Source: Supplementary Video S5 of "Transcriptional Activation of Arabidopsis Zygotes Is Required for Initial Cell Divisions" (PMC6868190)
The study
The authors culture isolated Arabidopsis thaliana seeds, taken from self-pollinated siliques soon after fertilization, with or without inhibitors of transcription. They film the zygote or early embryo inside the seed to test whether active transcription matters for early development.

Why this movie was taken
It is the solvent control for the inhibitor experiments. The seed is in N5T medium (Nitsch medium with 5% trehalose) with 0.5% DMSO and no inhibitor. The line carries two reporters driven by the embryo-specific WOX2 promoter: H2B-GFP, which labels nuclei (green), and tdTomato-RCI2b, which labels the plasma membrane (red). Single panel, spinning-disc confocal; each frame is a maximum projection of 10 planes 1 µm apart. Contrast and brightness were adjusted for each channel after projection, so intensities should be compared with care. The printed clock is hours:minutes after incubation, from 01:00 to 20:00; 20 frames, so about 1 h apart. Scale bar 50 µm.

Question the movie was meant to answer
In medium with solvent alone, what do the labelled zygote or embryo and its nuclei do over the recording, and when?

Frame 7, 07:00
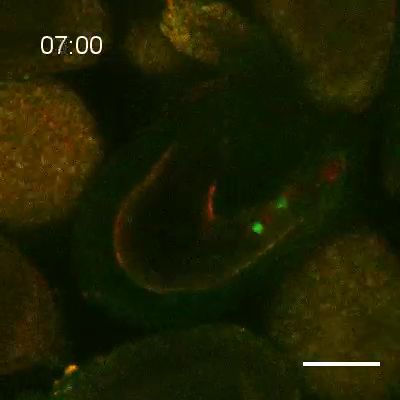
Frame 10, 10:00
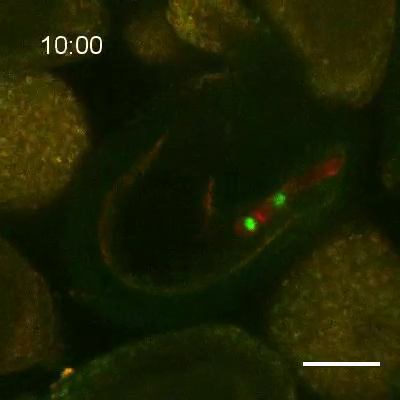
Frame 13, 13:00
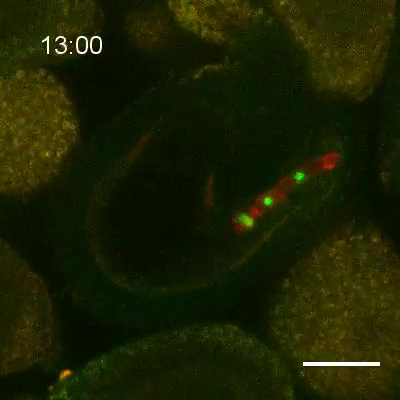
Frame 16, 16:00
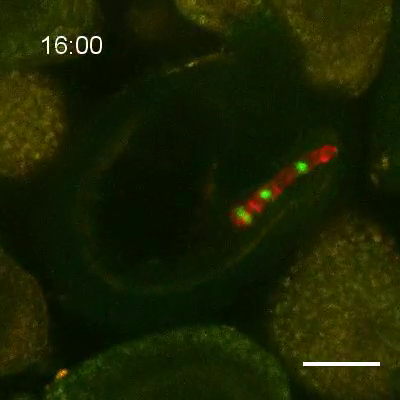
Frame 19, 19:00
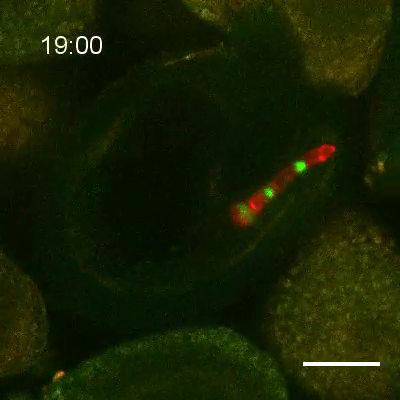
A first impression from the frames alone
The WOX2-driven H2B-GFP bias reverses: the apical lead is lost and basal-lineage nuclei become the brightest. Seen: at the two-cell stage the apical nucleus is nearly twice as bright as the basal one. By 13:00 each basal-lineage nucleus is brighter, although that lineage has also divided. The lower nucleus becomes the brightest object, while apical chromatin dims again after 16:00. Established: WOX2 expression becomes biased to the apical lineage after the zygote divides, so basal reporter would be expected to dilute. Membrane reporter over the apical cell holds, which argues against that whole end leaving the imaged depth. Inference: basal cells may keep synthesising the reporter, apical nuclei may lose or dilute H2B-GFP, or the reporter promoter may lack elements that restrict it. Depth within a 10 µm stack and adjusted contrast remain serious alternatives.

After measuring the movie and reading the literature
Stalk nuclei brighten while embryo-tip nuclei fade
In one cultured Arabidopsis seed the nuclei at the embryo's tip start brighter than those of its supporting stalk and end dimmer; stalk nuclei also gain label in the three other seeds measured, but only two of four show the tip fading, so a switch in gene activity between tip and stalk is not shown.

The cause cannot be settled here: raw stacks, a constitutive nuclear marker and nascent transcripts are missing, and there is only one solvent-control movie.

What is seen is clear. In this seed the apical nucleus leads after the zygote divides and loses that lead. Summed green signal, apical over basal lineage, goes from 1.79 at 07:00 to 1.40 at 10:00, 0.64 at 13:00 and 0.35 at 20:00. The most micropylar nucleus ends brightest. The first reader's observation is confirmed, in one seed of one.

Two changes make it up. The basal lineage gains label, from 15,003 to 33,822 units between 10:00 and 20:00. The apical chromatin dims and spreads, its mean falling from 121 at 11:00 to 55 while its area grows. These need not share a cause.

The other seeds separate them. Basal-lineage signal rises in four of four measurable seeds. The apical lead, where one existed, is lost in three of three by summed signal: here, in flavopiridol (1.27 to 0.44) and in delayed AMA (1.31 to 0.84), the last slight and clipped. Strong apical dimming occurs in only two of four, this seed and flavopiridol, and in both the apical nuclei are also soft. In AMA and plain medium they stay bright. Two of the three crossings are in transcription inhibitors, which makes a promoter switch an awkward common cause, though residual transcription is possible.

Several results count against simple explanations, including my first one. The flavopiridol seed reverses without dividing. Simulated overlap of daughters in a maximum projection shifts the ratio by about 0.86, where 0.46 is needed, so projection is a minor part. Apical membrane red falls relative to the septum after 13:00 (0.97 to 0.64), but it was equally low at 10:00, and edge sharpness also drops at the micropylar nucleus. Loss of depth is therefore plausible, not demonstrated. Early apical clipping exaggerates the basal catch-up.

I favour persistent label accumulation in the stalk lineage plus division-related dilution and poorer recording of the apical end (60%). A true reversal of WOX2 activity gets about 15%.

Basal signal itself is not new in kind: wild-type pWOX2:DsRed2 has been reported in basal-lineage cells beside the embryo proper, despite reviews that call WOX2 apical-restricted. What remains is its rise in the most micropylar nucleus over time. The source paper prints frames of this movie in Fig. 3c but neither describes nor plots lineage brightness in what I read.

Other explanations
1. Continued WOX2-promoter activity in the basal lineage plus real apical decline, i.e. a true reversal of bias (about 15%). For: lineage sum crosses below 1 in 3 of 3 seeds with a lead. Against: apical mean falls in only 2 of 4; S10 apical mean (105-119) stays at or near basal level (97-113); both other crossing seeds are inhibitor-treated (flavopiridol, AMA), so a transcriptional cause is awkward there.
2. Display clipping/contrast as the main cause (about 10%). For: contrast adjusted after projection; apical pixels clipped early; S3 and S10 clipped later. Against: clipping pushes ratios towards equality and cannot carry S5 to 0.35.
3. Apical depth loss alone (about 10%). For: diffuse apical signal. Against: does not explain basal sum doubling from 15,003 to 33,822.
4. Maximum-projection overlap alone (<5%): simulated effect too small.
5. Wrong lineage orientation (<3%): septum and micropylar cap place the two-lobed cluster at the apical end.

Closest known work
Nearest: PMC4807781 (opened at WOX2 passages): wild-type pWOX2:DsRed2 in zygote, apical lineage and basal-lineage cells next to the embryo proper. Same: WOX2 reporter in basal derivatives. Differs: no live time course, no ratio. Left as new: rising signal in the most micropylar nucleus and the falling ratio, in few seeds.
PMC11180018 (opened): GFP-WOX2 throughout the embryo proper to early heart; mentions pWOX2:H2B-GFP of Zhang et al. 2017 (not read).
PMC13062709, PMC12138180 (opened): say WOX2 becomes confined to the apical lineage after zygote division, citing Haecker 2004 (not read).
PMC7070050, PMC11218825, PMC5890105 (opened, no match for the words searched); PMC11711944 and PMC10095797 (opened, nothing on this).

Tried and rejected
My first draft named division and projection geometry as the main cause and said S10 goes the opposite way. Both were wrong: the simulated projection effect is small, and S10's ratio rises to 1.31 and then falls to 0.84. General bleaching: rejected. Red membrane as proof of steady depth: not valid, but its decline is not proof of depth loss either. Apical cross-section width: no trend. Watershed counts in S3 over-segmented and mixed nuclei, replaced by a check. S4 measured in a box containing the scale bar, which was excluded by position.

